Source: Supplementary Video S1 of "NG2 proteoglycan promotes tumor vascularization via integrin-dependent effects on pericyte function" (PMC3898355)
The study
The authors ask what NG2, a cell-surface proteoglycan made by pericytes but not endothelial cells, does in pericyte behaviour and in pericyte interaction with endothelial cells. They use mouse brain tumours with pericyte-specific NG2 loss, and human cell cultures in which pericyte NG2 is knocked down by siRNA.

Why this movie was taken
It is the control for a co-culture assay; a companion movie uses NG2 siRNA-treated pericytes. Human brain microvascular pericytes (control condition; the exact control siRNA is not stated for the movie) and human umbilical vein endothelial cells (HUVECs) were mixed at 1:4 and seeded on gelled, growth-factor-reduced Matrigel. Single panel, greyscale, with no fluorescent marker visible, so the two cell types are not distinguished by colour. The printed clock runs from 00:00 to 03:59, read as hours:minutes from the text (54 frames, about 4.5 min apart). No scale bar is visible. The dark strip at the left edge is not explained.

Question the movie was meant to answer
How do pericytes and endothelial cells behave and arrange themselves during the first hours of co-culture, as a baseline for comparison with NG2 knockdown?

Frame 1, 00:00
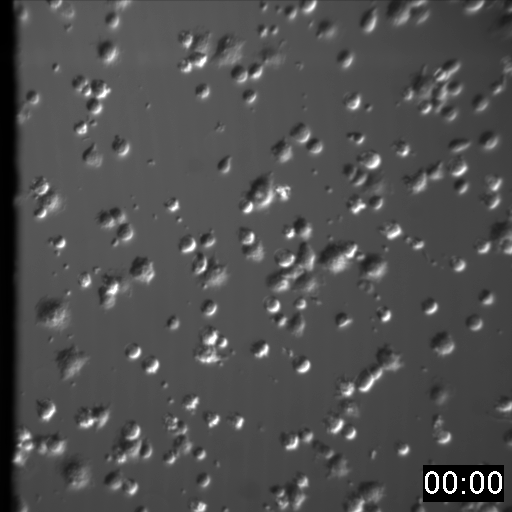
Two cell types that share capillary walls in the brain and elsewhere are being put back together on a substitute basement membrane. Human brain pericytes and HUVECs, about one to four, sit on Matrigel, a soft gel rich in laminin and collagen IV. In other work, endothelial cells on this gel bind it through integrins, pull on it, crawl toward one another and join into cords within hours, while pericytes migrate, contract and attach along those cords, partly guided by endothelial PDGF-B. NG2 on pericytes is known to promote β1-integrin signalling, so its loss could weaken adhesion, motility or contact with endothelium. This control shows how the pair behaves with pericyte NG2 presumably intact.

At the clock's start, the cells have not yet built a network. Most are still rounded, as expected of cells recently detached and seeded, with little visible spreading, and they lie singly or in small, scattered clumps. A few are teardrop-shaped or have ragged, lumpy margins, which may be early protrusion or blebbing. The larger, blurred bodies could be pericytes, cell aggregates or cells at another depth; without a marker, I cannot assign identity from shape. Some clumps were probably formed during seeding, so touching cells are not yet evidence of active recruitment.

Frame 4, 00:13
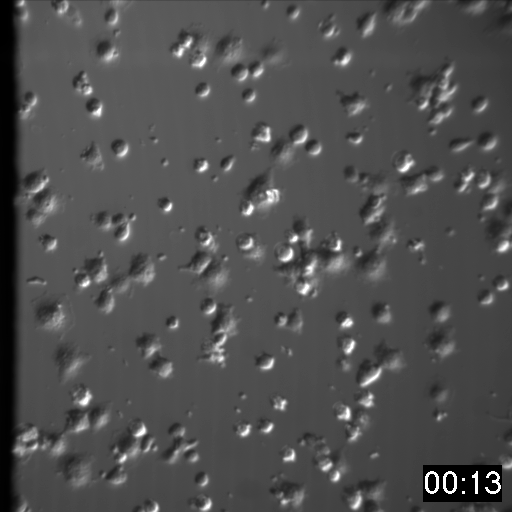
The cells are beginning to adhere and spread, but the population is not uniformly anchored. Beside a clump in the lower middle of the field, a rounded cell flattens within minutes into a ragged body touching the round cell next to it. A nearby rounded cell turns angular while hardly moving, and another extends a short pointed process. Probably integrins are engaging laminin and collagen IV, and actin-driven protrusion is replacing the rounded, contracted cortex of suspended cells. The broad, blurred bodies largely hold position, which suggests they were already attached.

Meanwhile, several still-round cells shift by a diameter or more between frames. That is much faster than endothelial cells or pericytes usually crawl, so loosely held cells are probably drifting or rolling. Some clumps gain or rearrange members, including the central one, but drift could cause such encounters; subsequent spreading may make them stick. Directed recruitment and pericyte identity remain unproven, and no cords have formed.

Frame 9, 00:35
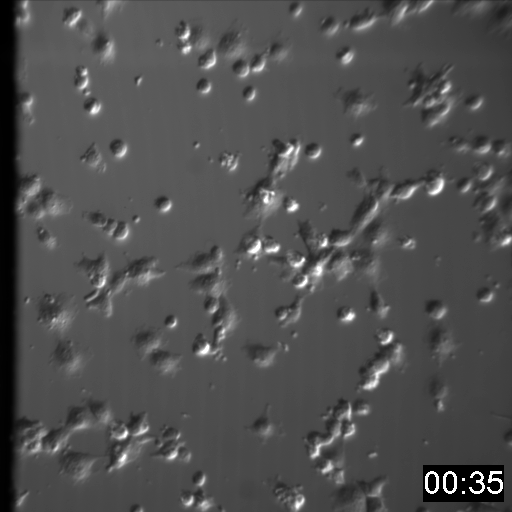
The cells are now joining into the first multicellular cords, so contact is becoming lasting attachment. A lumpy cell between the central clump and its upper-right neighbours stretches into a spindle, and by 00:31 it links with a cell at the clump's edge to form an oblique bridge that persists. Below the clump, another cell extends a tapered process up to it. Probably actin-driven protrusions find neighbours, cadherin junctions hold them, and myosin tension pulls the cells into line; gel strain may also guide them.

In the lower right, loose round cells gather into a beaded row within minutes, then draw into two compact chains with a gap between. Initial drift followed by adhesion and contraction would explain this. At the lower left, linked cells border an open patch, an early mesh.

Some single cells flatten, yet several isolated round ones barely change, so anchoring remains uneven. Which cells are pericytes, and whether they lead this joining, remains unknown.

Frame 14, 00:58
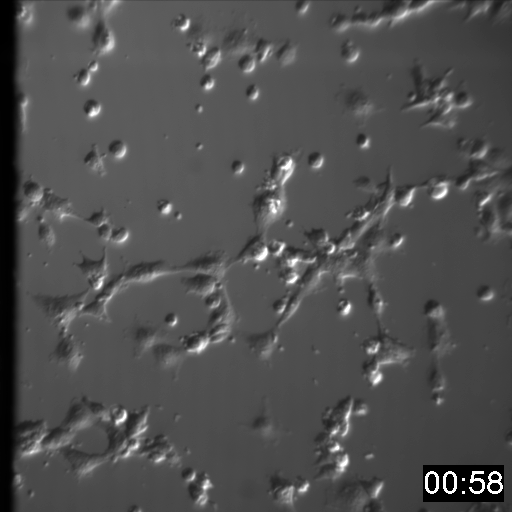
The cells are now linking separate islands into a network, with long processes and tension doing most of the work. By about 00:44 the left-hand chain reaches the pair beside it, and that pair connects through a spreading round cell toward the central clump, making one cord across much of the field. Below the clump, a tapered cell lengthens steadily until its tip meets a broad, blurred cell that has hardly moved. On the clump's right, a spindle sends a thin strand to the upper compact chain, where a cell fans out by 00:54.

The straight strands, and the smoother, rounder margin of the lower-left opening, suggest actomyosin tension carried through cell junctions. Matrix strain could help aim the extensions, but chance encounters remain possible. One rounded cell appears to land on the clump and shift along its oblique cord, while several isolated cells stay round. Either cell type could be bridging; none can be called a pericyte here.

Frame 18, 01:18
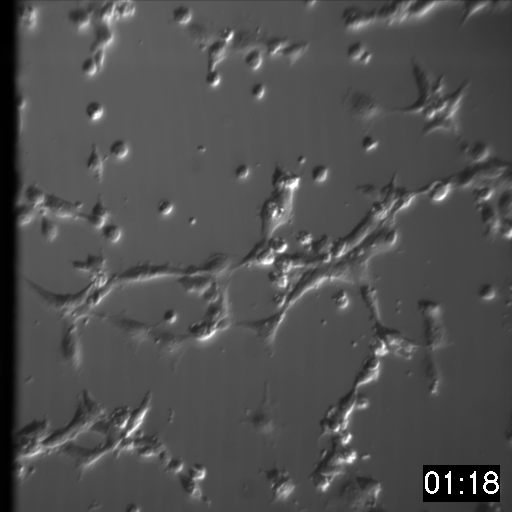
The network is now closing into loops, and its cords are thinning and tightening. Below the central clump, the broad, blurred cell that had held still sends a process sideways, reaching the curved column of cells by about 01:13 and enclosing a polygonal gap. To its left, other blurred cells stretch into a faint strand that completes a second loop. These cells are therefore active bridge-builders, though still not identifiable as pericytes or HUVECs.

In the lower right, the two compact chains meet by about 01:09, then narrow into one beaded cord, while the fanned cell above reaches toward a separate upright spindle. Contraction probably follows each contact: the clump's lower margin becomes a smooth concave arc, as expected of an edge under actomyosin tension, and the lower-left opening shrinks toward a slit. Gel deformation could contribute.

A rounded cell appears above the clump at 01:13 and lies against it by 01:18, too fast for ordinary crawling. Many isolated cells remain round, so cells are still joining the network unevenly.

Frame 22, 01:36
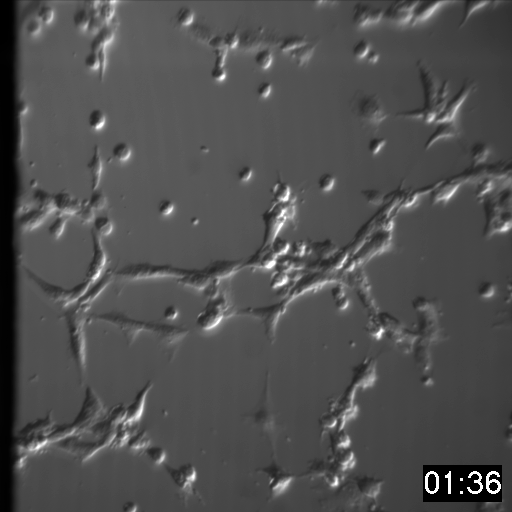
The network is now remodelling under tension: some bridges fail while others form. In the lower right, the beaded cord parts from the fanned junction cell by about 01:22, and the gap widens as the cord's free end draws back. Probably actomyosin pull exceeded the strength of a young cell-cell contact. The cord's lower end meanwhile gains a thin link to a neighbouring cell by 01:36. The lower strand of the left loop also appears to separate from the curved column at the end, so that closure may have been temporary.

Elsewhere contacts strengthen. The fanned cell merges with the upright spindle, and its link to the central clump becomes a continuous strap. On the left, a cell swings its process upward and joins the chain above by about 01:31, pulling into a smooth arc. A downward process from the same junction nearly reaches the lower-left mesh. A round cell flattens into the upper-right cord, so cords also grow by incorporation. Neither breaking nor bridging cells can be identified as pericytes.

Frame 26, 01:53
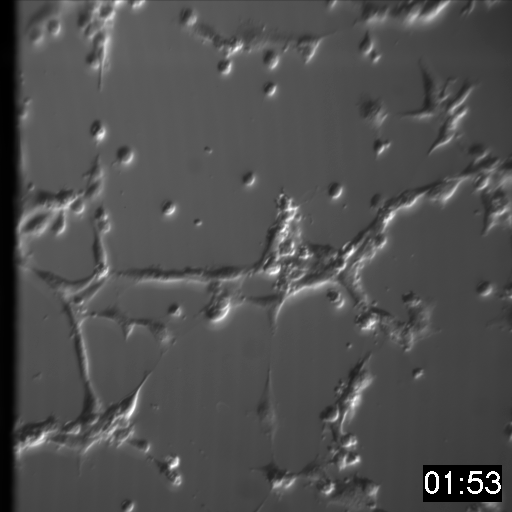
The network is now consolidating: thin contacts become load-bearing cords while cells pack together. The left junction's downward process joins the lower-left mesh by about 01:45 and thickens into a strap. The mesh's opening collapses into a compact cord, as the cells probably pull together through junctions and actomyosin. Its pointed neighbour lengthens into a fine thread reaching the loose end of the left loop's lower strand, so that broken side now has a new partner. The main left cord straightens, consistent with rising tension.

In the central clump, separate round cells press into a triangular mass, probably by adhesion and contraction. Below it, a blurred cell whose lower process already reaches the lower chain raises its upper process in line with a spur from the clump; any strand joining the two tips is at the limit of what can be seen. On the right, the upright spindle shortens toward the clump, leaving a small round body behind, while the detached beaded cord extends a tip back toward its lost contact. Breakage is therefore followed by renewed probing. Many isolated cells stay round, and pericytes remain unidentifiable.

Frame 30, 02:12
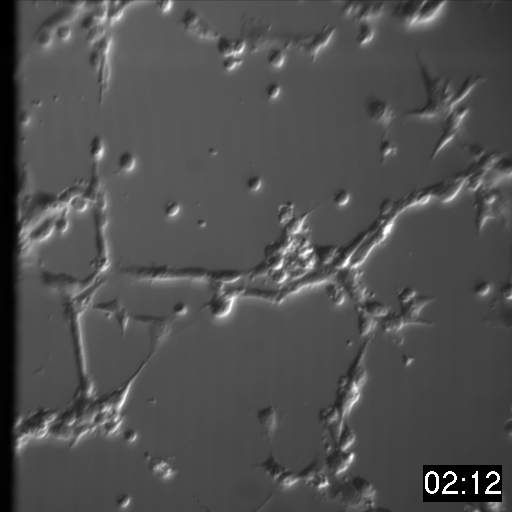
The network is now being sorted by tension: weak links fail while well-connected cords tighten. Below the central clump, the two facing processes pull back together by 01:58. The clump's spur shortens into its edge, which by 02:12 is an almost smooth arc, while the lower cell withdraws its process and becomes compact; its foot on the lower chain thins and also appears lost by about 02:07. Recoil from both sides at once suggests that a very fine strand, too faint to confirm, had joined them under actomyosin load. The left junction's outward arm and the tail of cells beside the lower-left mesh also come free by about 02:07, and the tail draws into an isolated cluster.

Repair succeeds on the right. The detached beaded cord's probing tip regains the junction below the upright spindle by about 02:07, re-closing the gap lost at 01:22. The central mass shortens, leaving a rounded body at its apex, and a thread from the left loop to the bulging cell under the main cord becomes clearer. Many isolated cells remain round, and pericytes cannot be told apart.

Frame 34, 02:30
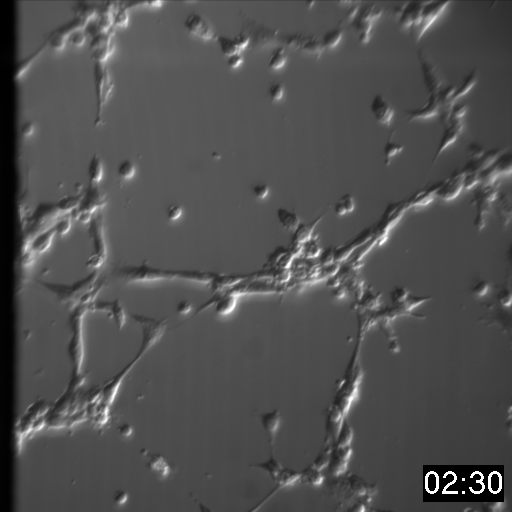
The network is now contracting as a whole and seems to be drawing its matrix with it. Unattached round cells above the main cord shift down toward it while those beneath the lower-left mesh shift up toward that, and one near the right edge stays almost still; such different motions argue against stage drift and suggest cell traction straining the gel. The left downward strap shortens and thickens. Beside the central clump, parallel strands close the slits between them, probably as cells add junctions side by side, though the triangular mass above keeps its shape.

A round cell close to a hair-thin filament from the clump's apex lengthens at 02:16, pinches by 02:21 and is two smaller bodies by 02:25. Division is the likeliest reading, since no second cell is seen arriving, although no chromosomes are visible. This cell had stayed round from the start, so failure to spread did not mean it was dead.

Protrusion continues too. The bulging cell under the main cord extends a thicker process along its thread to the left loop, and the left junction's freed arm becomes pointed. The cell that recoiled at 01:58 regains its thin link to the lower chain by about 02:16. Pericytes remain unidentified.

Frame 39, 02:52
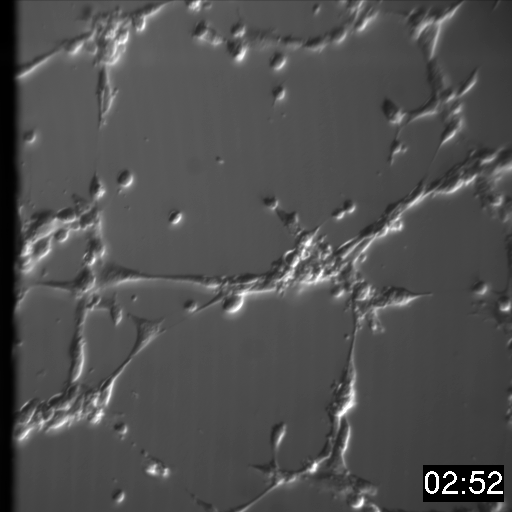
The network is now recruiting outlying cells while its existing cords compact. The star-shaped cluster at the upper right, until now almost an island, joins the cells above through a continuous cord by about 02:43. The faint thread from its lower tip to the oblique cord becomes a clear strand by 02:48, and its side arm meets a rounded neighbour. The left junction's freed arm likewise lengthens to the chain at the field's edge, so earlier breakage there is repaired.

Above the central clump, a blurred cell links to an isolated round cell, which then shifts toward it. The two bodies of the cleaved cell draw apart in line with the clump's filament, the nearer one lengthening along it. Probably protrusions adhere and then pull, so some round cells are captured rather than crawling in. The right-hand spur's two tips merge into one point, and from about 02:34 a hair-thin thread runs from it across the gap to a facing cell, while its small stalked body is drawn inward. Below it, the cord bunches into a mass on a narrowing neck, perhaps a future weak point. In the left loop, the strand to the triangular cell's upper corner thins to a thread.

Pericytes remain unidentifiable.

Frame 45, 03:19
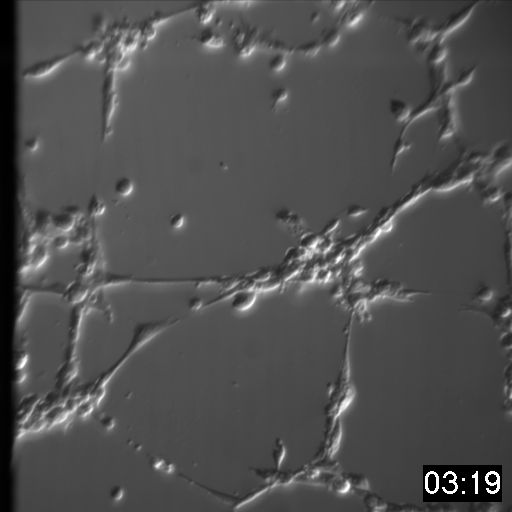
The network is now simplifying under tension: parallel strands fuse, branched cells straighten along the load and the thinnest links give way. In the left loop, the thread to the triangular cell's upper corner parts by about 02:57; a hooked stub stays at the junction side, while the cell draws in its corner and becomes a spindle in one smooth arc, probably because actomyosin now pulls only between its two remaining anchors. The star-shaped cluster likewise loses its strand to the oblique cord by about 03:15, and its lower tip rounds up. The main left cord thins into a taut line. Right of the central clump, the two oblique strands close into one cord, as do those in the lower cord. The narrow neck I flagged holds, as does the hair-thin thread from the right-hand spur, so thinness alone did not predict failure.

Recruitment continues. The cluster that came free by 02:07 becomes linked to the lower chain by a long, thin process. Above the clump, the round cell is drawn in. Of the two bodies of the cleaved cell, the nearer merges with the clump's process and the outer lengthens into a spindle, with a fine thread still between them. Isolated round cells above and below move slowly on toward the cords, supporting gel traction. Pericytes remain unidentifiable.

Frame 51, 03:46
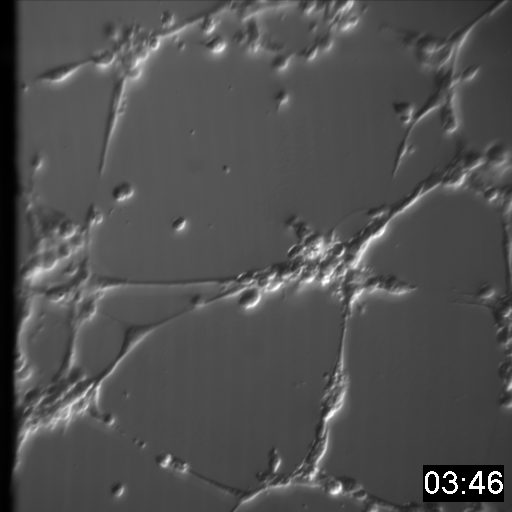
The network is still extending and replacing links while its existing cords tighten. From the upper-left cluster, a blunt, lumpy cord sharpens into a long spike that grows toward the pointed cell below, quickly until about 03:32 and then more slowly. A faint thread already spanned that gap, so the spike probably advances along an existing connection, with actin driving the tip and tension in the thread aligning it.

In the left loop, the triangular cell and the junction are rejoined by a thin curved process by about 03:41, enclosing an oval gap and replacing the strand lost near 02:57. Above the central clump, the outer half of the cleaved cell merges into the oblique cord, leaving the fine thread between the two halves as an arc to the clump; the cleaved cell thus bridges two parts of the network. On the right, the spur's hair-thin thread parts by about 03:41, and the spur then begins to shorten although thin processes extend from the facing cells.

Another isolated cell, round since the start, lengthens at 03:28 and is two-lobed by about 03:32. No second cell is seen arriving, so a dividing cell fits better than two cells adhering, but a large bleb is possible. Pericytes remain unidentifiable.

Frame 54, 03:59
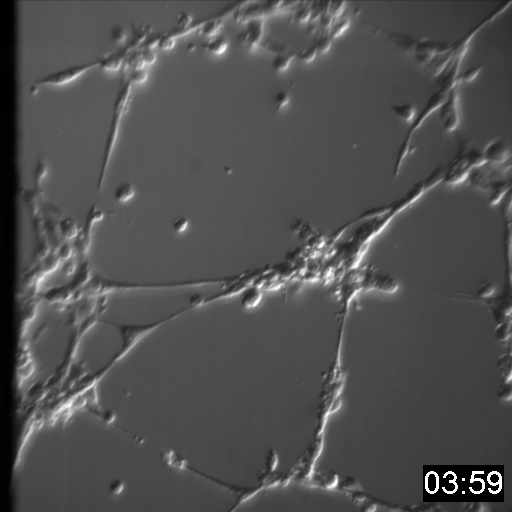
The network is ending the recording by reinforcing its useful links while withdrawing a protrusion that lost its tether. Above the central clump, the fine arc between the halves of the cleaved cell thickens by about 03:55 into a second strand beside the oblique cord, probably as cell bodies spread or slide along it. Meanwhile the right-hand spur, whose thread across the gap has parted, retracts and its pointed tip becomes blunt, consistent with actomyosin contraction once nothing resists it, although the facing cells still extend thin processes.

In the left loop, the triangular cell broadens into a three-cornered, concave-sided shape, and its upper process straightens toward the junction, as expected of a cell pulled from three anchors. The upper-left spike lengthens further along its faint thread and narrows the gap, though no thick join forms. The cleft in the two-lobed round cell becomes shallower, so if this was a division, the two halves have not clearly separated.

Nearly four hours in, this control mixture has formed a cord network that is still remodelling, with some cells round and unattached. Without markers, the movie cannot show where pericytes sit, what NG2 contributes, or whether the cords have lumens.

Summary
The cells build a network by adhering, reaching for neighbours and pulling, with each new link then tested by tension. At 00:00 mostly rounded pericytes and HUVECs lie singly or in clumps. By 00:13 some spread, and by 00:35 the first bridges persist. Processes join the islands into a long cord by 00:58, and loops close around 01:18.

Remodelling then dominates. The lower-right cord breaks near 01:22 and rejoins by 02:07, while two facing processes below the central clump recoil by 01:58. From about 02:12 the cords straighten, parallel strands fuse and outlying cells are captured. One round cell splits in two at 02:21, and its halves end up bridging the clump and the oblique cord. At 03:59 taut cords enclose large, nearly cell-free areas, although some protrusions are retracting and a few cells remain round.

Actin-driven protrusion, integrin and cadherin adhesion, and actomyosin contraction probably drive this sequence, with gel strain helping; none of these molecules is seen here. In epithelial cells on Matrigel, inhibiting myosin II slows the opening of such cell-free areas [PMC6834294]. In vessels, similar behaviours would help cells find partners and keep well-anchored contacts.

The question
Partly answered. The movie gives a clear baseline for the mixed population: scattered cells (00:00), a partial network (00:58), connected cords and loops (01:53), then compaction and rewiring (02:52, 03:59). Separate cell groups fall from about 75 to about 10, and the largest grows from about a tenth to nearly two thirds of the area the cells cover. In the knockdown companion, about 74 groups fall only to about 23 and the largest reaches about a third, with short cords and many isolated cells. That fits weaker joining, but the companion also starts with less cell cover (about 23% of the field against 31%), so this pair cannot separate NG2 loss from density.

It does not show how pericytes and endothelial cells arrange themselves relative to each other. Without markers, size, blur and shape cannot identify either type, so recruitment, pericyte coverage and leadership stay unresolved. One field per condition cannot establish normal variation between cultures.

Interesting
1. The network probably drags its gel. From 01:53 to 03:59, isolated round cells and a small particle above the main cord move one to two cell diameters toward the cords, while a round cell beneath the lower-left mesh moves up toward it. I am moderately confident; flow or crawling could contribute. Embedded beads, with and without blebbistatin, would test this.

2. Lost links can be replaced. The lower-right gap opens at 01:22 and closes by 02:07; the cell that recoiled at 01:58 also loses, then regains by 02:16, its link to the lower chain; and the triangular cell's strand parts near 02:57 and is replaced by 03:41. Other threads are not replaced: the right-hand spur retracts after its thread parts near 03:41. Tension may therefore select contacts rather than simply destroy them. The events are clear, the selection idea tentative. Labelled VE-cadherin and N-cadherin, with laser cutting of single strands, would test it and show which cell types form durable links.

3. Some cells stay round for hours beside an active network, yet not all are dying. One, round since the start, splits at 02:21, probably by division, and its halves join cords; another becomes two-lobed at 03:32. The rest may be poorly adherent, dying or too far from neighbours. Cell-type dyes, a DNA dye, a viability dye and varied seeding density would distinguish these.

